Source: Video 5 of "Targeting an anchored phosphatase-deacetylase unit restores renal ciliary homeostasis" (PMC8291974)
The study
The authors work on AKAP220, an anchoring protein that holds kinases, protein phosphatase 1 and other signalling proteins together, and ask what it does in the primary cilia and actin cytoskeleton of kidney collecting duct cells.

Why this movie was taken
It is one of three matching photobleaching (FRAP) movies, of wild-type, AKAP220-knockout and phosphatase-binding-mutant cells. This one is the knockout: live mouse inner medullary collecting duct (mIMCD3) cells with AKAP220 deleted by CRISPR, carrying lentiviral Arl13b-GFP, which marks the primary cilium (shown in grey). Cells were kept in 0.1% serum for 24 h and imaged at 37°C on an OMX SR super-resolution microscope. A 488 nm laser spot at the cilium tip was bleached for 0.1 s; the methods give five images before the bleach and 350 time points at 10 ms steps. Single panel; no printed clock, scale bar or label showing which end is the tip. The file repeats frames (about 379 distinct of 2255), so playback time is not real time.

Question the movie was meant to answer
How does the Arl13b-GFP signal in the cilium behave over time after a spot at the tip is bleached?

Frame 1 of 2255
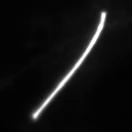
A kidney collecting duct cell has extended a single primary cilium, a microtubule axoneme sheathed in specialised membrane that normally projects into the tubule lumen as a sensor. Arl13b, a small GTPase held on the inner face of that membrane by its palmitoyl anchor, carries the GFP, so the signal outlines the ciliary membrane rather than the microtubules. In other cilia, membrane proteins like this move mainly by lateral diffusion, with some carried by intraflagellar transport, while the transition zone at the base restricts exchange with the cell body. This cell lacks AKAP220, which normally keeps kinases and protein phosphatase 1 close to their substrates, including regulators of actin and tubulin.

Bleaching the tip will ask how freely unbleached Arl13b-GFP from the shaft can replace what is destroyed there, and whether the shaft dims as it mixes with the bleached pool.

For now the cilium appears intact and unbleached: Arl13b-GFP fills it continuously from end to end, with almost none visible in the surrounding cell, as expected of a strongly cilium-enriched protein. The shaft curves gently and bends more near one end, but shape alone does not identify the tip. The signal looks near saturation, so modest differences in Arl13b density along the shaft could be hidden.

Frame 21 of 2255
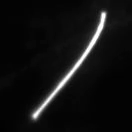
The cilium is still at its pre-bleach steady state: Arl13b-GFP stays continuous from end to end, and neither end has lost signal, so the bleach has not yet reached it. A steady pattern does not mean the protein is immobile. Individual Arl13b molecules are probably already moving along the membrane, but while all carry working GFP, their exchange leaves the overall distribution unchanged. Bleaching one end will make that hidden traffic visible.

The shaft also keeps its curve and both ends stay in place, so the axoneme is not visibly bending or changing length over these few images. That makes this a useful baseline: a sudden, local loss at one end would point to the laser rather than to the cilium swinging out of focus. Imaging light alone causes no obvious fading, although near-saturated signal could mask a small loss.

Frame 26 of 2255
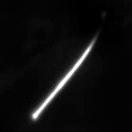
The laser has now destroyed the GFP fluorescence on Arl13b in roughly the last quarter to third of the cilium beyond the straight shaft. Because the bleach was aimed at the tip, the end with the sharper bend is the tip and the still-bright opposite end is probably the base. The loss is abrupt and local while the rest of the shaft keeps its position, so it reflects bleaching rather than shortening or swinging away. The membrane and the now-dark Arl13b are presumably still there.

A faint remnant persists at the very tip, separated from the shaft by a dark gap. It is probably Arl13b that was incompletely bleached at the edge of the spot, since molecules arriving from the shaft should fill the gap first; the faint haze of the cell is also darkest around the gap, as if the beam was centred there.

The basal half of the shaft brightens by about a tenth in the same step. Arl13b cannot have gathered there so suddenly while the tip was being bleached, so a slight focus, illumination or display change is likelier, and brightness before and after the bleach should not be compared directly.

The shaft signal tapers into the dark zone, probably from the beam's soft edge plus some diffusion during the pulse. This gradient will drive net tipward spread of fluorescent Arl13b, but clear recovery is not yet visible.

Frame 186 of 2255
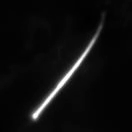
Arl13b-GFP is redistributing along the ciliary membrane, with unbleached molecules from the shaft moving tipward while darkened ones presumably move the other way. The gap closes early with faint signal that soon runs unbroken to the tip, and the bent segment then brightens more gradually. The neighbouring shaft dims and its brightest stretch retreats toward the base, so the tip is drawing on a pool already inside the cilium. Imaging fade may add to this dimming, but cannot explain the tipward gain.

The steep bleach edge relaxes into a long, smooth gradient, as lateral diffusion predicts. At the stated 10 ms spacing this took under 0.3 s, in which intraflagellar transport at about half a micrometre per second (PMC3736543) would carry a train only a fraction of a micrometre. Trains are therefore too slow to be the main route, whether or not any could be seen. The gap refilled at first without the distal remnant brightening, supporting incomplete bleaching there; only once the gap had caught up did the very end begin to gain.

Recovery is still partial, so Arl13b is clearly mobile without AKAP220, but whether the loss alters its speed requires the wild-type comparison. Saturation could hide losses near the base.

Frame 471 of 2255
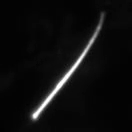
Arl13b now reaches the end of the cilium in quantity: the bent tip segment about doubles its signal. Overall mixing is slowing, because the segment gains less per image than just after the bleach, but the outermost end, which had hardly changed while the gap was filling, now gains faster than before. That lag is what diffusion predicts, since molecules reach the bend first and the closed end last. Meanwhile the brightest stretch of the shaft retreats a little further toward the base, so the gradient becomes longer and shallower and molecules must be drawn from farther down. Slowing therefore need not mean that Arl13b is becoming trapped.

The signal still falls across the bend, but just past it is nearly even out to the very end. That fits a closed tip, where arriving molecules can only turn back. The smooth profile shows no sharp internal barrier.

The base stays put while the distal shaft shifts sideways by less than its own width, probably passive sway of an anchored axoneme and too small to explain the tip's gain. The tip remains dimmer than the proximal shaft, so recovery is incomplete, and any resupply from the cell body cannot be resolved.

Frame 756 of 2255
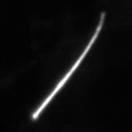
Arl13b-GFP is still evening out along the ciliary membrane, and the exchange now seems to draw on the proximal half of the cilium. The bent tip segment gains by more than a quarter, at little over half its previous rate, while the saturated core of the middle shaft narrows and shortens, and the shaft nearer the base begins to thin as well. Diffusion in a closed tube predicts this: the tip's gain is paid for by an ever longer stretch of membrane, so each region changes less. Cumulative imaging fade would also dim the shaft and offset part of the tip's recovery, so the shaft's loss cannot all be counted as transfer.

A slightly broader stretch in mid-shaft and a faint bright point at the bend stay in place as the gradient relaxes around them. They are therefore not moving transport trains, and probably reflect local membrane shape or tilt. The basal end remains brightest, so mixing is incomplete, but no immobile block of Arl13b is evident.

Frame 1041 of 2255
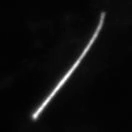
Arl13b-GFP is still flowing toward the tip, though more slowly. The bent tip segment gains about a sixth more signal, most of it beyond the bend, where the last stretch rises by roughly a fifth. The middle and basal shaft meanwhile dim by about a tenth, and their saturated core narrows and breaks up. In a membrane tube sealed at the tip and restricted at the base, mixing alone should balance shaft loss with tip gain. The shaft is much longer than the bent segment, so its total loss now exceeds the tip's gain, which suggests that imaging fade is adding to transfer. The tip's rise in spite of that fade means recovery is not yet over, and its slowing does not by itself show a trapped Arl13b fraction.

The brighter stretch in mid-shaft and the bright point at the bend flicker in strength but keep their places while the gradient relaxes around them, which still favours local membrane shape, tilt or Arl13b density over moving trains. The basal end stays brightest, probably from residual gradient, local membrane geometry, or both.

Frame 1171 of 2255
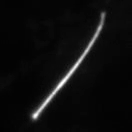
Arl13b-GFP stops building up at the tip in this interval, which adds mostly a slow dimming of the shaft. Mixing is not complete: the bent tip is still only about half as bright as the proximal shaft. The proximal shaft dims by about a tenth and the middle shaft less, losing its saturated core except for a short stretch on the basal side, while the bent tip shows no lasting gain; its brief brightening at the bend is no larger than earlier flicker. Loss without matching gain again points to imaging fade, with a small tipward flow probably still offsetting it at the tip.

As the shaft dims, the basal end stands out as a compact bright spot. Its persistence favours local geometry, such as membrane tilting along the viewing axis toward the cell, or a small concentrated Arl13b pool, over leftover gradient alone. Fresh supply through the transition zone is possible, but no signal is seen spreading outward from there. Anchorage and length are unchanged, so the dimming is not shortening.

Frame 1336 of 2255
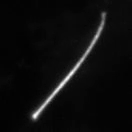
Arl13b-GFP keeps a base-to-tip gradient that changes little over this interval. The shaft dims by roughly a tenth and loses more of its saturated core, while the bent tip gains nothing lasting and stays clearly dimmer, so slow transfer and imaging fade probably still offset each other there. The remaining difference could be unfinished diffusion, fewer Arl13b molecules or less membrane near the tip, or tilt, and does not alone show a trapped fraction.

Most small bright patches along the shaft come and go without a continuous path, so they look like noise or focus changes, but the brighter stretch in mid-shaft stays where it has been. At the stated 10 ms spacing, these images span only about 0.3 s. Intraflagellar transport, about half a micrometre per second in mammalian cilia (PMC3736543), would barely move a train in that time, so the absence of travelling spots here is weak evidence against it.

The base stays anchored and still brightest, while the distal shaft bows slightly, probably from passive sway.

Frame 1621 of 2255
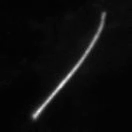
Arl13b-GFP now dims along the whole cilium, most at the base and least at the tip. Over this interval the compact basal spot loses about a seventh of its signal and ends no brighter than the middle shaft, the shaft loses about a ninth, and the bent tip about half as much. The base-to-tip contrast therefore shrinks slightly without a tip gain, as expected if imaging fade acts everywhere and a small tipward flow partly offsets it distally.

The basal decline weakens my earlier suggestion of a persistent concentrated pool there, although slight defocus could contribute; the spot still stands a little above the shaft next to it, as local membrane geometry would explain. Near-saturation probably hid its earlier losses. Any resupply through the transition zone is too slow to offset the loss over these images, about half a second at the stated spacing. Arl13b redistributing within the cilium thus remains the best explanation for the earlier tip recovery.

The brighter stretch in mid-shaft stays in place, smaller patches appear and vanish without a continuous path, and the cilium keeps its length and curve.

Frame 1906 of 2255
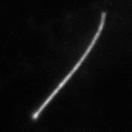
Arl13b-GFP shows little further net gain at the tip. Over about half a second at the stated spacing, the middle shaft loses about a sixth of its signal and the proximal shaft less, while the bent tip holds or rises by a few per cent, no more than it has fluctuated before. The contrast narrows, and imaging fade offset at the tip by residual tipward flow still explains this.

The base again stands out as a compact bright spot because the shaft beside it has dimmed; the base itself is about a tenth weaker, and its signal rises and falls between images, so I would not read this as new Arl13b entering through the transition zone.

The brighter patch on the basal side of mid-shaft keeps the same place, though its contrast varies between images. A travelling train would have moved and random noise would not return to one spot, so a local difference in membrane shape, tilt or Arl13b density is likelier. The axoneme keeps its length and curve.

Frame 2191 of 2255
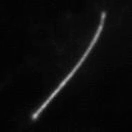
Arl13b-GFP is at a near-plateau along the ciliary membrane. Over another half second or so at the stated spacing, the base and the whole straight shaft dim by about a tenth, while the bent tip loses only about half as much and stays somewhat dimmer than the proximal shaft. The remaining contrast thus shrinks mainly through shaft loss, which fits imaging fade with at most a weak tipward flow. The small bright knob at the very tip is no larger than earlier flicker, so it is not evidence of Arl13b accumulating there.

The mid-shaft patch remains at the same place while fading with the shaft, again favouring a small local difference in membrane shape, tilt or Arl13b density.

Most tip recovery came early, so Arl13b clearly moves within the cilium without AKAP220. Its mobile fraction and any change in speed need fade correction and the wild-type comparison.

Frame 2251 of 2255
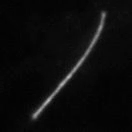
Arl13b-GFP ends the recording near its plateau along the ciliary membrane, with no net redistribution over these last ten or so images, about 0.1 s at the stated spacing. The bent tip nearly holds its signal, still somewhat dimmer than the proximal shaft, and the small dimming of the base is no larger than its earlier flicker, so it says nothing about exchange through the transition zone.

The mid-shaft bright patch spreads out, sharpens again, then is joined by weaker patches on either side. Its own place does not change, so the fixed local feature stands, while the neighbours are probably noise or small chance differences in Arl13b density.

Overall, the tip refilled fast and then slowed as the shaft dimmed, which fits diffusion within a largely closed membrane tube. Arl13b therefore does not need AKAP220 to be mobile; whether AKAP220 tunes that mobility rests on fade-corrected comparison with the wild-type and phosphatase-binding-mutant cilia.

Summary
The primary cilium is a membrane tube around microtubules, closed at its tip and restricted at its base by the transition zone (known from other work). Arl13b-GFP, lipid-anchored to that membrane, reports how its proteins mix. Times are approximate, after the bleach and at the stated 10 ms spacing.

Before the bleach (frames 1-21), Arl13b-GFP filled the cilium steadily. By frame 26, the laser had darkened the distal quarter to third. By frame 186 (0.3 s), faint signal was continuous to the tip and the neighbouring shaft had dimmed, so unbleached Arl13b was moving distally. The bent tip then doubled its signal by frame 471 (0.75 s), with the very end rising last, and kept gaining more slowly until about frame 1041 (1.7 s), while the bright shaft pool retreated toward the base. Afterwards the tip held or dimmed only slightly while the base and whole shaft dimmed more (frame 1621, 2.7 s; frame 2251, 3.7 s). Imaging fade plus weak residual tipward flow probably explains this. The cilium kept its length and anchorage throughout.

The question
This movie answers it partly. The bleached tip recovers without AKAP220: signal is lost at frame 26, returns along a smooth gradient from the shaft by frame 186, and rises further to frame 1041 as the shaft dims. This fits lateral diffusion of Arl13b already in the cilium; at the stated timing the spread is too fast for intraflagellar transport. The bent tip is about half as bright as the basal half of the shaft at frame 1041 and about three-quarters near the end, but the later change comes largely from shaft loss, so flattening is not all recovery. Near-saturated early signal, a jump in shaft brightness at the bleach, and uncorrected fade prevent a reliable half-time or mobile fraction. In the matching wild-type and phosphatase-binding-mutant movies the bleached tip also refills from the shaft, but one cilium each, with different fade and saturation, cannot show whether AKAP220 changes the speed.

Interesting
1. Arl13b mixes along much of the cilium within about two seconds. A rough diffusion fit gives a coefficient of about 0.06 cilium lengths squared per second: 1.5 square micrometres per second for a 5 micrometre cilium, about 6 for 10 micrometres. That is well above the 0.25 measured for the ciliary receptor SSTR3 (PMC3736543), and worm ARL-13 recovers with a half-time near two minutes after partial bleaching (PMC3854969). Lipid anchoring or a soluble fraction could explain this, or the true frame interval may be longer. Confidence is low without a scale bar; test with verified timestamps, single-molecule tracking and a palmitoylation mutant.

2. The base and shaft dim late without matching tip gain. Imaging fade is likeliest, and the wild-type cilium dims even faster, but Arl13b leaving through the transition zone would look similar. Confidence in fade is moderate; test with unbleached cilia at the same exposure, varied exposure rates and whole-cilium bleaching.

3. A patch about a third of the way from the base stays roughly a tenth brighter than its surroundings, at the same place from before the bleach to the end, while the Arl13b around it exchanges. Local membrane shape, tilt or a site that concentrates Arl13b would do this; a moving train or noise would not. Confidence that it is fixed is high, but in its cause low; test with a second membrane marker, unsaturated imaging and fixed-cilium controls.

